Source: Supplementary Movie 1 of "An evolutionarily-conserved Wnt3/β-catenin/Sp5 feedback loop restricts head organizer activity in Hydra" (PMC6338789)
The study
The authors look for genes that regulate the head organizer of the freshwater polyp Hydra, the tissue that directs head formation. They silence candidate genes, including the transcription factor Sp5, by electroporating siRNAs into living animals, then examine intact and regenerating polyps. A Hydra has a tubular body with a head at one end (a dome called the hypostome, ringed by tentacles) and a foot with a basal disk at the other.

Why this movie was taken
It is the control in a set of feeding tests. The animal is intact (not cut) and received scramble siRNA, which targets no Hydra gene of interest. Live Artemia are offered as prey. Single panel, dark background; no fluorescent marker is mentioned, and the colours appear to be those of the animals themselves. The first frame shows the polyp alone; orange-yellow Artemia are present in the last. Frame interval, playback speed, total duration and scale are not stated, and no clock or scale bar is visible in the frames provided.

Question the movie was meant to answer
How does an intact control polyp behave when live Artemia are present?

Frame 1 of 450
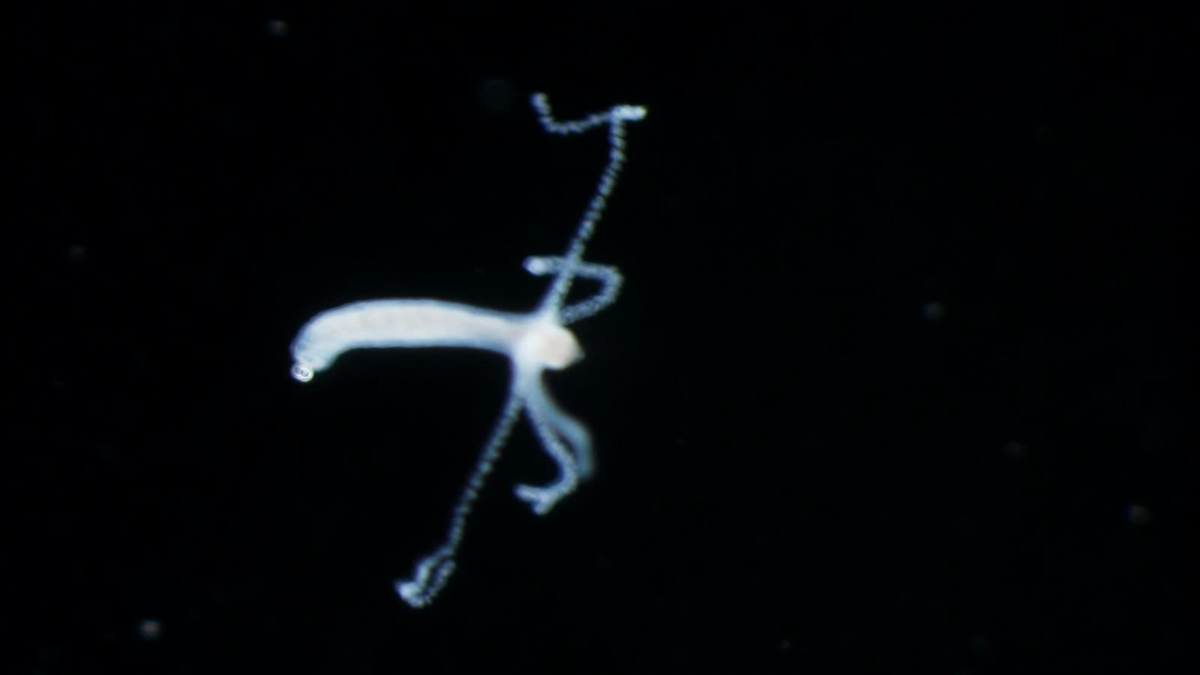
This intact Hydra is a tube of two epithelial layers, epidermis and gastrodermis, around a gut cavity. It has one head and one foot, the layout expected when a single head organizer at the hypostome tip maintains the axis. The dome-shaped hypostome, where the mouth opens, projects beyond a ring of at least five tentacles, and the opposite end narrows to the basal disk. The beading along the thin, stretched tentacles fits clusters of nematocytes mounted in epidermal battery cells.

In Hydra generally, prey contact fires these nematocysts, which pierce, poison and hold the animal. Chemicals leaking from the wounded prey, notably reduced glutathione, then help trigger tentacle bending and mouth opening, coordinated by the nerve net and carried out by contractile epithelial cells. Because scramble siRNA targets no gene of interest, this polyp sets the baseline for whether a normally patterned head can catch and swallow Artemia.

No prey is present yet. The polyp appears relaxed, with an elongated column and several tentacles extended far into the water, a posture suited to intercepting swimming prey, though some are bent or curled at their ends. The hypostome is a closed-looking cone with no visible gape, so feeding has not begun. One frame cannot show spontaneous movement.

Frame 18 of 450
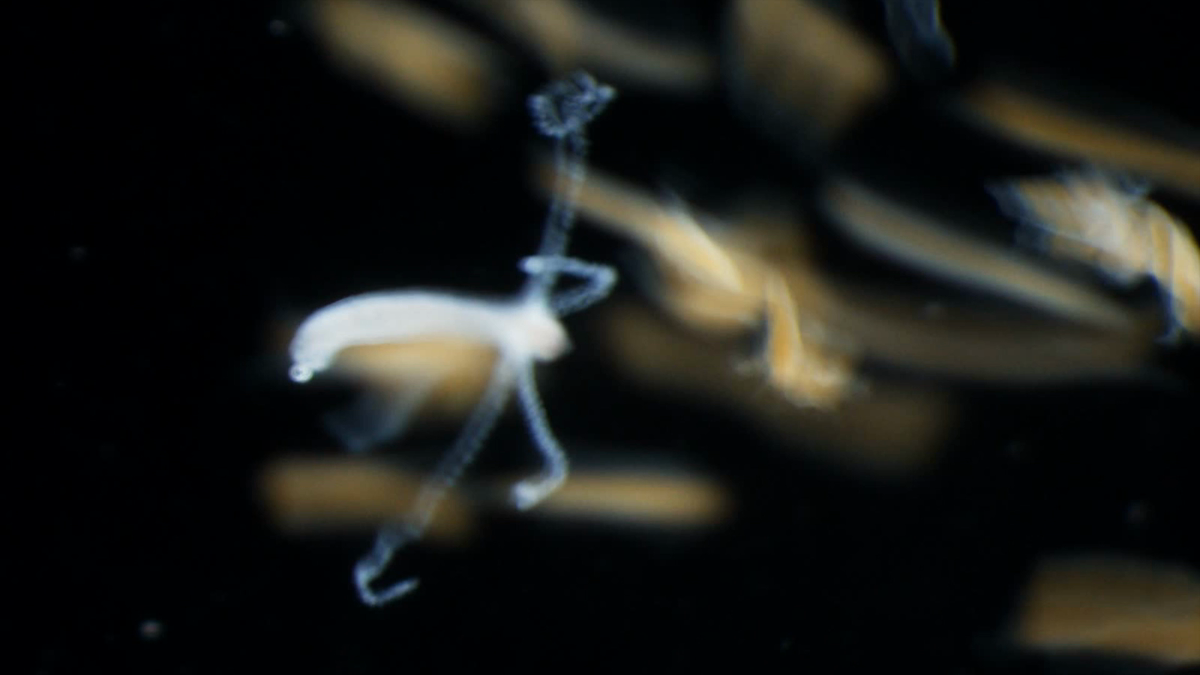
The polyp meets its first prey partway through this interval, and its feeding response is not yet visible. Before any Artemia appear, one tentacle already sweeps from beside its neighbours back toward the foot, while the column and the other tentacle bases stay almost still. That suggests active bending by epithelial contraction, probably spontaneous, although a faint water disturbance could contribute.

The Artemia then arrive together from the head side and reach the tentacles within a few frames. Their long, roughly aligned motion streaks suggest a current from the feeding pipette, with antennal swimming perhaps explaining the more crooked tracks.

As they pass, the long tentacle on the opposite side of the head from the swept one shifts and its end bunches up. Drag or prey contact could do this, so it does not yet show nematocyst firing. No prey is clearly held, and those overlapping the column may lie at another depth. The column stays extended and the hypostome shows no gape, so the influx has not triggered whole-body contraction.

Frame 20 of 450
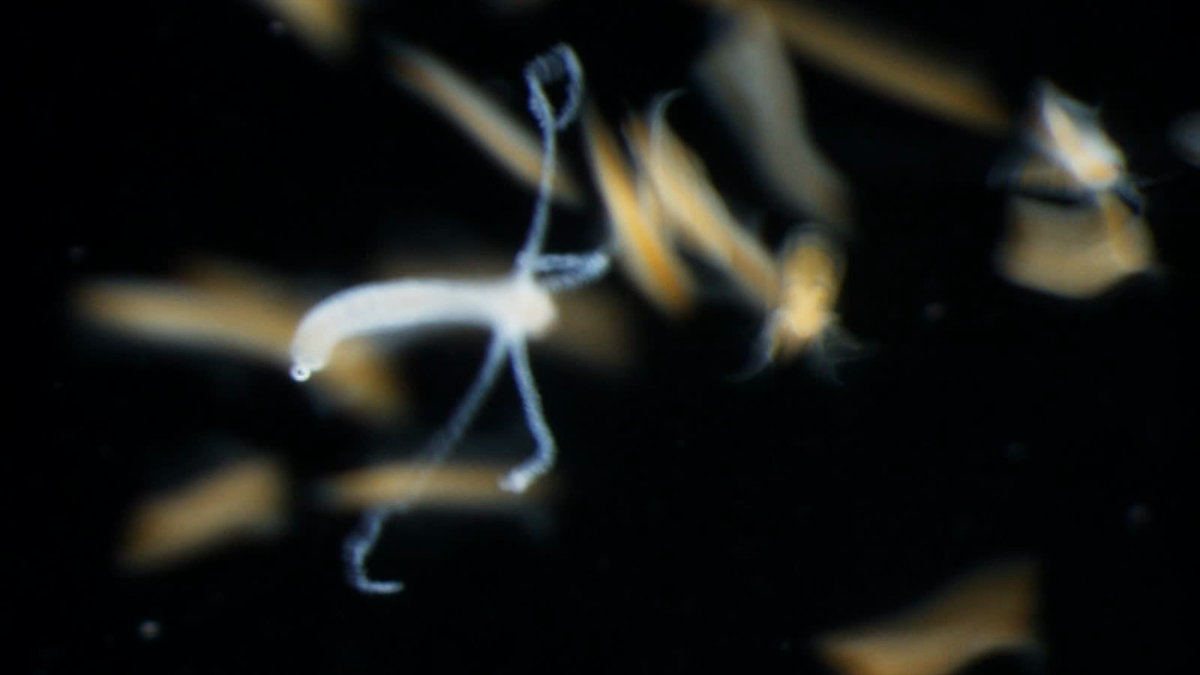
The polyp is still being swept by water and prey rather than visibly feeding. The tentacle that bunched up earlier now opens into a loop on a thinner, straighter stalk, and the hairpin-bent tentacle beside the head flattens. The empty tentacle that had swept footward, still trailing beside the column at the start, is no longer seen there and has probably been carried behind the body. These changes came within two frames while the basal disk stayed in place and the head shifted only slightly. Passive drag on compliant tentacles explains them well. A contractile response would more likely shorten and thicken the tentacles and draw them toward the mouth, although active bending could contribute.

The Artemia tracks now point in more varied directions, and one animal near the head is slow enough to show its spread antennae, suggesting that the inflow is weakening and swimming is taking over. Another passes close to the hairpin tentacle, but overlap in projection does not prove contact, and no prey is visibly held. The hypostome looks blunter without a gape, probably from a small change in head angle. The column remains extended, so the disturbance has not provoked whole-body contraction.

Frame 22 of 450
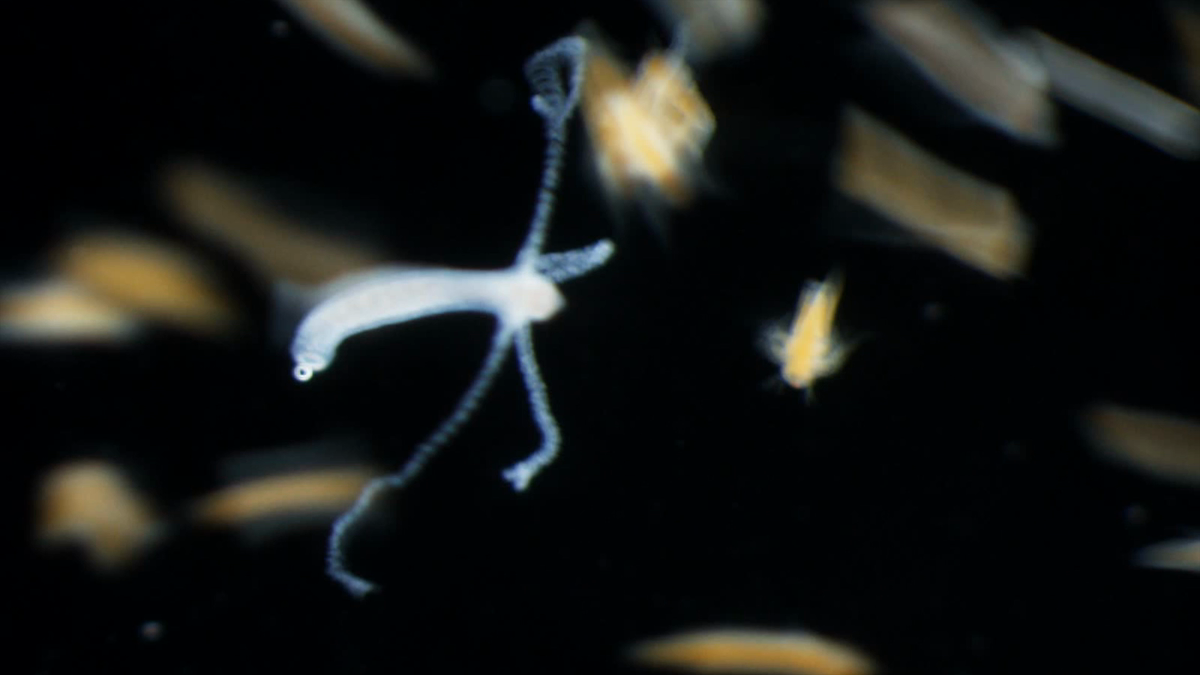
The polyp's flexible tentacles are still being rearranged around a nearly fixed body, with no clear feeding response. The looped tentacle folds more tightly near its end, yet its stalk does not shorten, and the longest tentacle on the opposite side loses its end hook as its tip swings footward. A pale smear now shows on the far side of the column near the foot, probably the swept tentacle being carried right across the body. These uncoordinated changes, with none drawing toward the mouth, fit continuing water drag, though local bending could add to them. The hairpin tentacle now looks like one short, thick rod; its two limbs may simply overlap, so contraction is not established.

Two blurred Artemia come alongside the looped tentacle, the likeliest place for a capture so far, but neither is visibly held. Another near the head has barely moved and shows its appendages, clear of every tentacle. The hypostome is conical again, supporting a change in head angle rather than mouth opening.

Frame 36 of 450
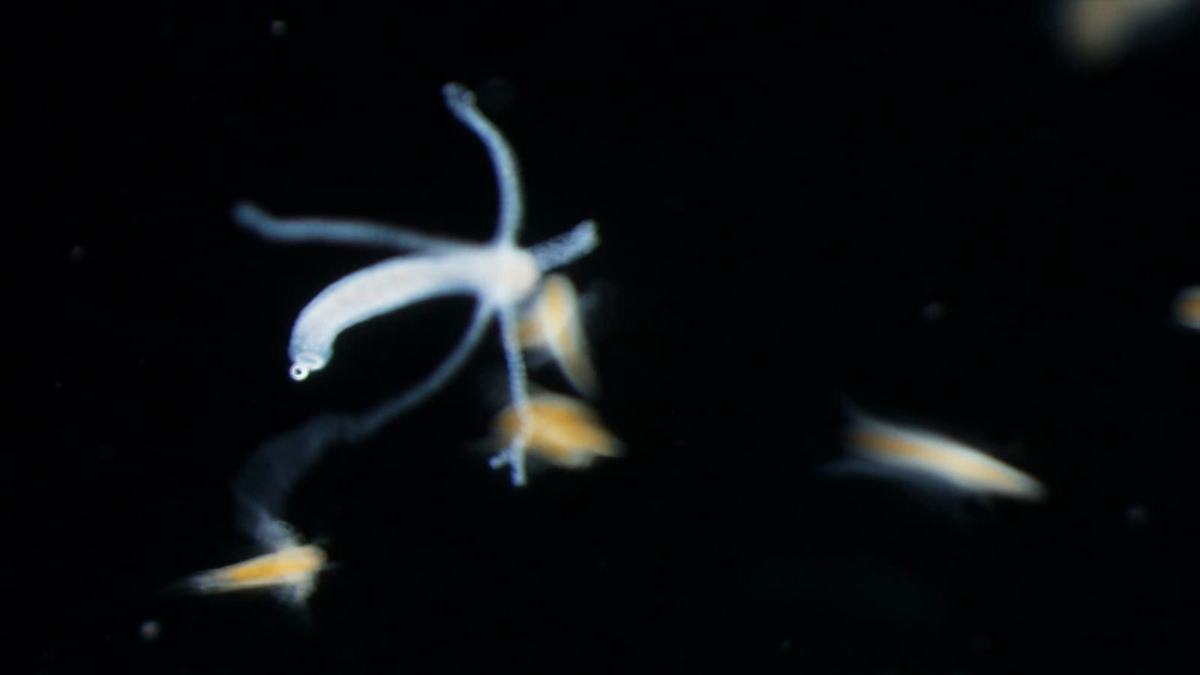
The polyp's tentacles respond or are displaced in several places, but no capture is established yet. The longest tentacle meets an Artemia near its tip, then its outer half sweeps footward so fast that it blurs. The Artemia barely shifts as the tentacle moves, so this fits a brush with its beating appendages, or a current or active bend, better than a tether; at the end the two still overlap.

The formerly looped tentacle straightens, shortens and thickens, then curves footward. This points to active epithelial contraction better than to drag, perhaps set off by the Artemia that touched or passed its end. It holds no prey and bends away from the mouth, so it is not a feeding movement.

The empty tentacle that swept footward earlier now lies along the other side of the column. With five tentacles before and after, it has probably crossed behind the body, most simply carried by the inflow.

Late in the interval, two more Artemia reach the head, one beside the hypostome and one overlapping the fork-ended tentacle; contact is unproven. The head draws slightly footward, shortening the foot-to-mouth distance by a few per cent, from mild contraction or a change of tilt. No gape shows.

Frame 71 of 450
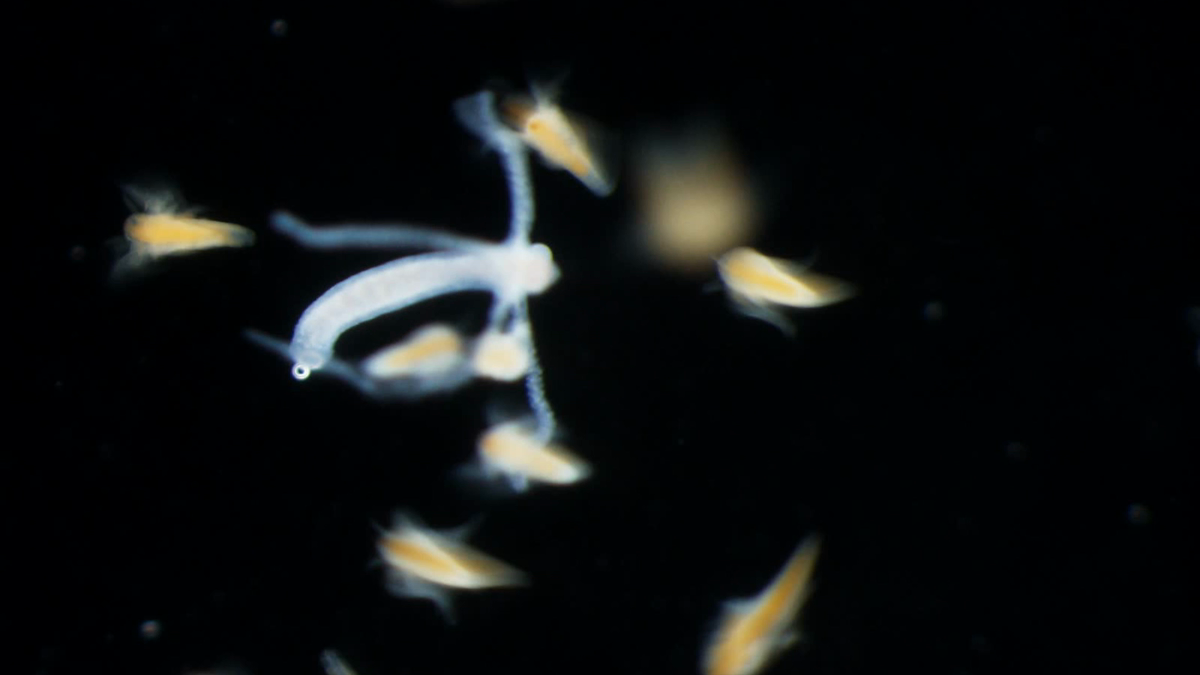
The polyp is now catching prey, and several tentacles probably hold Artemia at once. An Artemia that had arrived beside the hypostome stops at the base of the longest tentacle early in the interval and stays there, giving the first convincing capture. Another swims in to join it, then settles beside the same tentacle's bowed middle. A third remains at the tip of the tentacle opposite, bending it. Free swimmers keep crossing the field meanwhile, so repeated contact fits tethering by discharged nematocysts, although the threads are not resolved. A fourth Artemia has only just met the fork-ended tentacle, and its capture is unproven.

The longest tentacle first swings on past the basal disk and clear of the Artemia it had brushed, which drifts away, then settles beside the column with its load.

The short tentacle beside the hypostome steadily shrinks to a stub without visible prey. Contraction is plausible, perhaps spread through the nerve net or triggered by prey chemicals, but tilting toward the viewer could look similar. The column stays extended, no prey has clearly been carried to the mouth, and no gape is visible, so capture is ahead of ingestion.

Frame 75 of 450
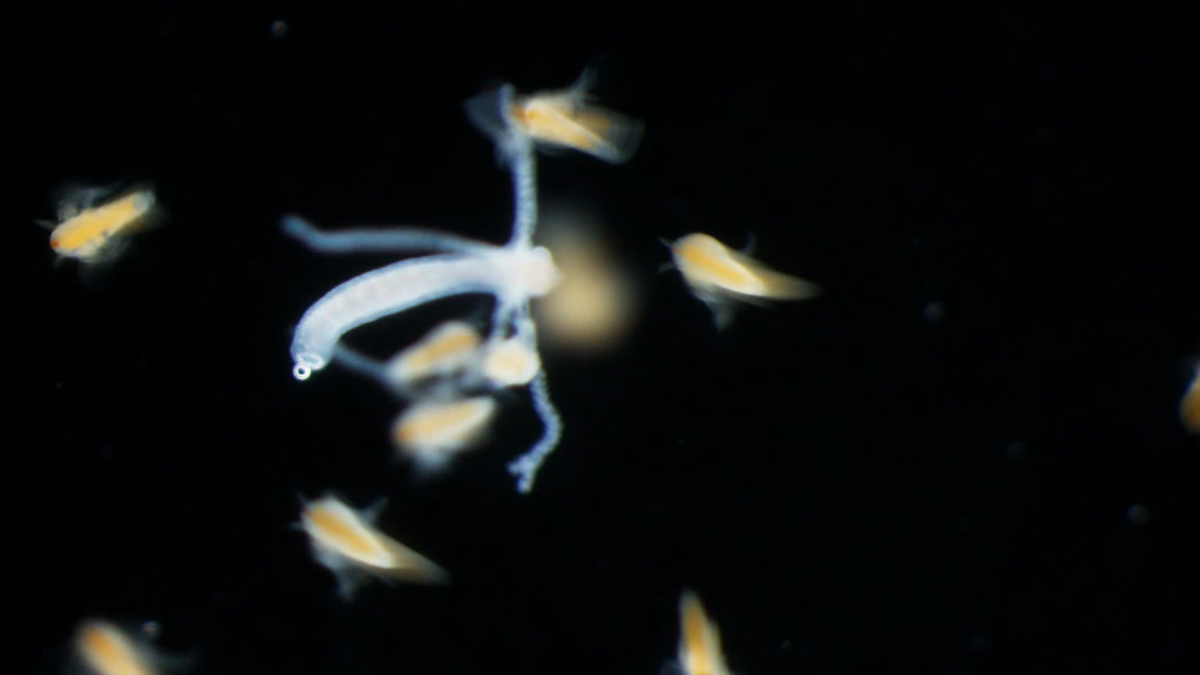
The polyp keeps its hold on three Artemia, while the fourth slips past the fork-ended tentacle. That animal crosses the tentacle's end, leaving the tip almost where it was with only a sharper bend along its length. It then comes to lie close beside the captive on the bowed middle of the longest tentacle, within reach of a second set of nematocysts. Either it passed the first tentacle at another depth, or too few threads held to tether it.

The tentacle on the opposite side gives better evidence of capture: its tip flicks back and forth as the Artemia beside it turns and kicks, yet the two stay together, as expected of live prey on a tether.

The longest tentacle now draws in its free end, which had reached past the basal disk, while the prey at its bowed middle shifts slightly headward. Epithelial contraction beginning to haul prey in would explain both, though struggling prey could also drag the tentacle. The column and hypostome are unchanged, with no gape. The blurred Artemia near the mouth lies out of focus and is not evidence of contact.

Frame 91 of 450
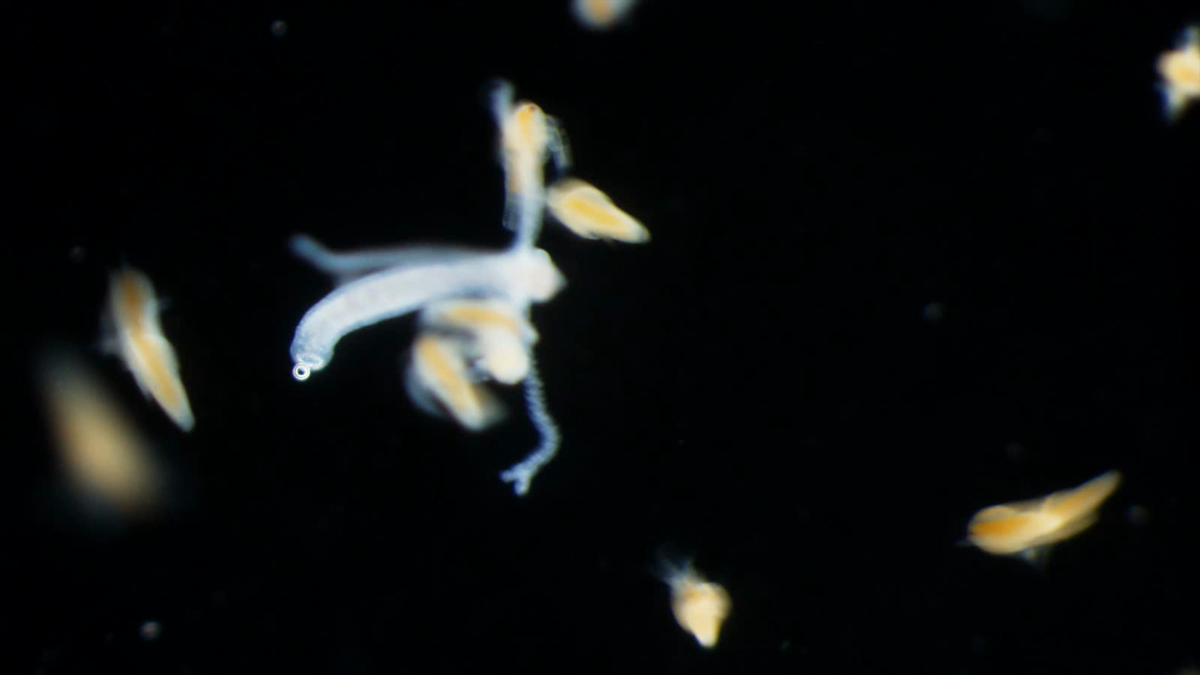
The polyp now hauls prey toward its head with the longest tentacle, whose free end withdraws from near the basal disk until it disappears among the captives or behind the column. The mid-tentacle Artemia comes close to the column just behind the head. The animal that had slipped past the fork-ended tentacle joins it and stays, turning repeatedly about the same spot, making four probable captives. Moving tentacle and prey together headward favours epithelial contraction over struggling alone.

On the opposite tentacle, the captive swings inward and then stays lengthwise against the shaft. Extra nematocyst attachments or venom could restrain it, although its appendages remain extended. This tentacle has not clearly shortened, and a newcomer beside it is not proven caught.

The empty tentacle along the column and the fork-ended one barely change, so retrieval looks local to the loaded tentacle. The hypostome is more pointed but shows no gape, and swallowing has not begun.

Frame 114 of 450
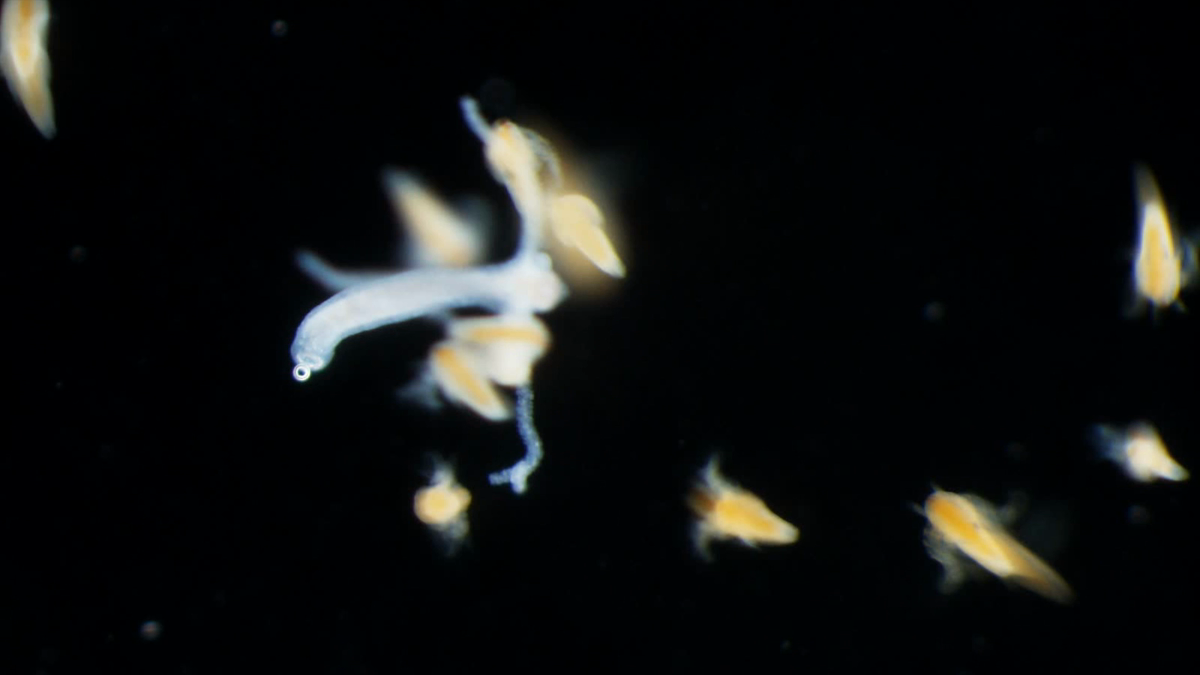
The polyp now probably holds a fifth Artemia, while hauling slows to a gradual tightening around the head. The newcomer beside the opposite tentacle keeps its front end close to the shaft while its tail swings around, a pivot that fits nematocyst tethering better than chance proximity. The captive already on that tentacle moves slightly toward the column as the shaft curves, perhaps from early contraction, though the pull of two prey could also bend it.

On the other side, the retrieved captives shift a little farther headward and pack closer together. The outer one swings and returns, so it is probably still struggling and venom has not fully immobilised it.

A blurred swimmer crosses the loaded tentacle and continues toward the column, and another passes just beyond the fork-ended tentacle; neither is held, probably because they lie at other depths or out of reach. The empty tentacle lies closer to the column by the end, without carrying prey. The hypostome still shows no gape, so accumulating captives have not yet produced visible mouth opening.

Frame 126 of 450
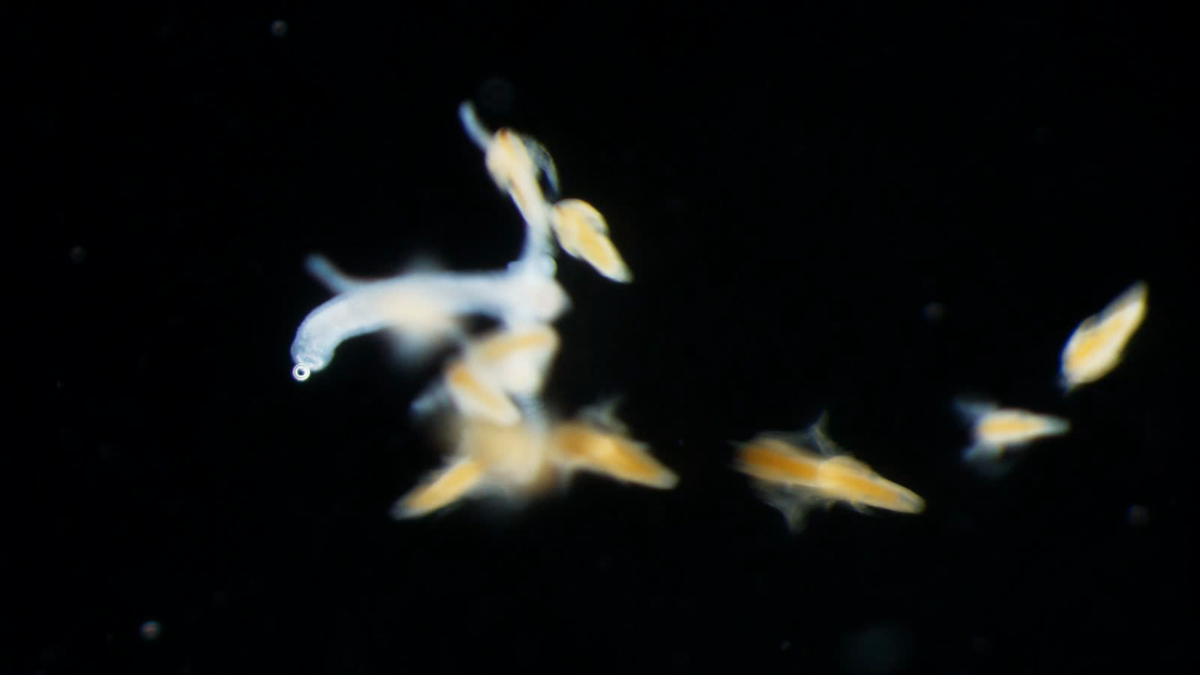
The fork-ended tentacle probably makes its first capture, the polyp's sixth. A nearby Artemia turns and drives its front end into the tentacle tip, then keeps that contact while its body stays angled footward. Within a few frames the tentacle's end loses its fork-like outline and bends toward the head side. Prey tugging against nematocyst threads would explain both, but a swimmer pushing on a compliant tip remains possible, and an out-of-focus animal hides the contact by the end. A second Artemia swims up to the same tentacle from the head side; its contact is unproven.

The out-of-focus animal drifts past the hypostome and over the captives without slowing or disturbing them, which supports its being at another depth. On the opposite tentacle, the fifth Artemia keeps its place beside the shaft, strengthening the case that it is held.

The retrieved captives make no clear progress toward the mouth, and the hypostome stays conical without a gape. The polyp is still accumulating prey faster than it brings them in.

